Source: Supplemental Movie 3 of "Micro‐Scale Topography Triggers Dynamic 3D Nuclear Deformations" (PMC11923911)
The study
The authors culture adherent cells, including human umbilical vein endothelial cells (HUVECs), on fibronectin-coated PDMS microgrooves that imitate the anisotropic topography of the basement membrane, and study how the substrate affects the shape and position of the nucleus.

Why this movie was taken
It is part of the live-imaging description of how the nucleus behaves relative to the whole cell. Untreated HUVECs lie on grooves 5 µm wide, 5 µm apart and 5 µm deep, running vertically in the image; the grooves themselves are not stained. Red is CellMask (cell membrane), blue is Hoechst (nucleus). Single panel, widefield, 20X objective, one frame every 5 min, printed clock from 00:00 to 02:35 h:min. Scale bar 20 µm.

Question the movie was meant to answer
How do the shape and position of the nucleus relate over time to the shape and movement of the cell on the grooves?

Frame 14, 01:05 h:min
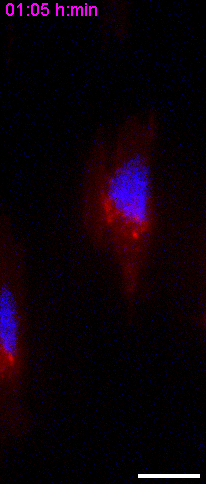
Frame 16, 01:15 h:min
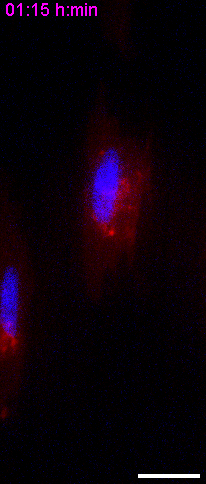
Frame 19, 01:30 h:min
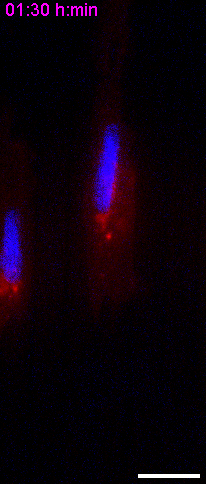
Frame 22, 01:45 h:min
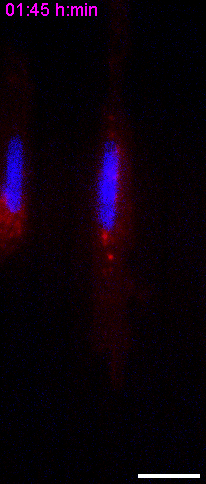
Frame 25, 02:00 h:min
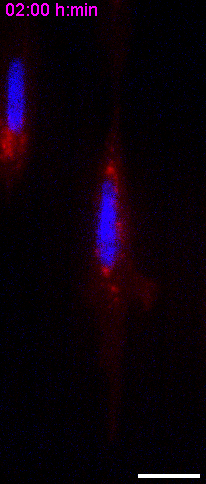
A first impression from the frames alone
The two groove crossings have opposite kinetics: slow entry and fast release, then fast entry and slow release. In the first crossing the nuclear edge facing the new track creeps across over about 20-25 min (00:50-01:10). The old edge then withdraws about 7-8 µm within one 5-min interval (01:10-01:15). In the second crossing the new edge jumps about 6 µm in one interval (02:10-02:15), close to its final line. The old edge then retracts by a similar distance over about 20 min and has not finished by 02:35. Distances are approximate readings from the sheets. The pattern suggests a barrier with two separate steps, mounting the ridge and leaving the old groove, and either step can be rate-limiting. A possible cause is which anchors are released: the old ends had mostly let go by 01:15, whereas the old rear arm and front were still present through much of the second crossing. The notes describe each crossing but do not compare the timing of the two edges.

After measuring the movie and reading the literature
Nucleus crosses two grooves with different edge timing
In one endothelial cell the nucleus moved to the neighbouring groove and back: on the first trip its rear edge let go within five to ten minutes, on the return it dragged for about twenty minutes and had not finished, but two crossings of one cell cannot show why.

The cause cannot be tested here: there is no adhesion marker, no force, no height, and 5 min between frames. What can be tested is timing, in one cell that crosses twice, the second time incompletely.

A cell on grooves must carry its stiff nucleus over a ridge to change groove. On the first trip the edge facing the new groove crept 1.3-1.6 µm per 5 min for about 15 min and then moved 4.2 µm in one interval; the old edge then moved 6.8 µm in a single interval. On the return the new edge moved 2.9 and then 4.8 µm, while the old edge never exceeded 2.3 µm per interval. Central durations were about 13 min entry and 5 min release, against 7-9 and about 19 min. Release therefore differs strongly. Entry differs less than twofold and peak entry steps are nearly equal. Thresholds do not change this, though the display changes at frame 26 and the advancing edge is blurred on the return.

Across four measured crossings the new edge led in four, release was slower than entry in three, and only the first trip shows slow entry with fast release. Old edges speed up late in the other HUVEC and in the myoblast, so the unfinished trip may lack its last step.

The first reader proposed that old anchors had mostly gone by 01:15. About a quarter of the local membrane signal was still in the old groove then, with a long dim arm. A fresh measurement beside the nucleus supports a link with the cell body in part: on the first trip both ends passed to the new groove 2-3 min before the nuclear edge, and on the return the upper end passed 2 min before. But the lower end on the return passed 11 min before, and in the other HUVEC the nucleus released about 20 min after the cell had shifted. The match is full in one of three HUVEC crossings.

The source paper already reports partly caged shapes during entry and exit, protrusion before exit, and both correlated and decorrelated nuclei. Its figure appears to use only the first crossing. Work in channels describes slow nuclear entry followed by acceleration. What remains new is separate timing of the two nuclear edges in one cell: a small example of known variability, not a mechanism.

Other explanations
1) Ridge barrier with two separately limiting steps (first reader), about 20%. For: new edge leads in 4 of 4 crossings. Against: any soft body crossing a step moves front before back; only 1 of 4 is release-fast; no height or force data. Required tests (labelled grooves, fast imaging, adhesion or myosin changes) cannot be run here.
2) Old anchors set release, about 20%, overlapping the best account. For: sharper arm handover in crossing 1. Against: at 01:15 the old groove still holds 21-26% of local arm signal and a dim old-track band about 53 µm long by a rough threshold (visible), so 'mostly let go' is at best partly true; Movie 4 releases without a matching arm step.
3) Truncation, about 40% as a contributor: crossing 2 may end in a quick release after the movie. For: late acceleration in Movie 4 (1.0, 1.6, 2.4, 4.4 µm per 5 min) and 5.5 µm in 15 min late in the myoblast; crossing 2's last step is its largest. Against: about 20 min of slow release already precede it.
4) Contact with the neighbour in the old track, or motion along the groove with rotation, about 20%. For: neighbour meets the upper thin arm; before crossing 2 the nucleus moves about 4-6 µm per 5 min along the groove and tilts to 30 degrees. Against: crossing 1 also tilts to 29 degrees, in one frame. No test possible.
5) Focus, display or mask artefact, about 5%. Against: stable over thresholds; crossing 1 has no display change.

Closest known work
PMC11923911 (source; opened): nearest. Same movie and transition, partly caged intermediates, protrusion before exit, cell-to-cell difference in exit speed and correlated versus decorrelated nuclei. Left as new: separate timing of the two nuclear edges and its difference between two trips of one cell.
PMC11338266 (opened by passages): cancer cell nuclei in hydrogel channels slow at entry and then accelerate, read as an elastic barrier and release. Same idea; differs in whole-cell channels, cell type, and use of nuclear velocity, not edges.
PMC10881163 (abstract only): fibroblast trailing edges retract irregularly and abruptly; a cell edge, not a nucleus.
PMC9120158 (abstract only): endothelial streams on microgrooves; abstract mentions no nuclear edges.

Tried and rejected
Drift: rejected for most frames. Mask threshold 0.6-1.2: same steps. Uniformly slow entry in crossing 1: rejected, it ends in a 4.2 µm jump. Peak entry speed differs: not supported (4.2 vs 4.8 µm per 5 min). Complete loss of old ends by 01:15: rejected. My first draft said cell signal moved at similar rates in both trips; that was wrong, crossing 1 is faster (0.29 vs 0.18 in 15 min). First arm measurement crashed; the repeat used a peak-relative threshold and merges neighbours in some frames, so local windows were added. Movie 4 and myoblast durations use hand-chosen frame windows. Searches cover titles and abstracts only.

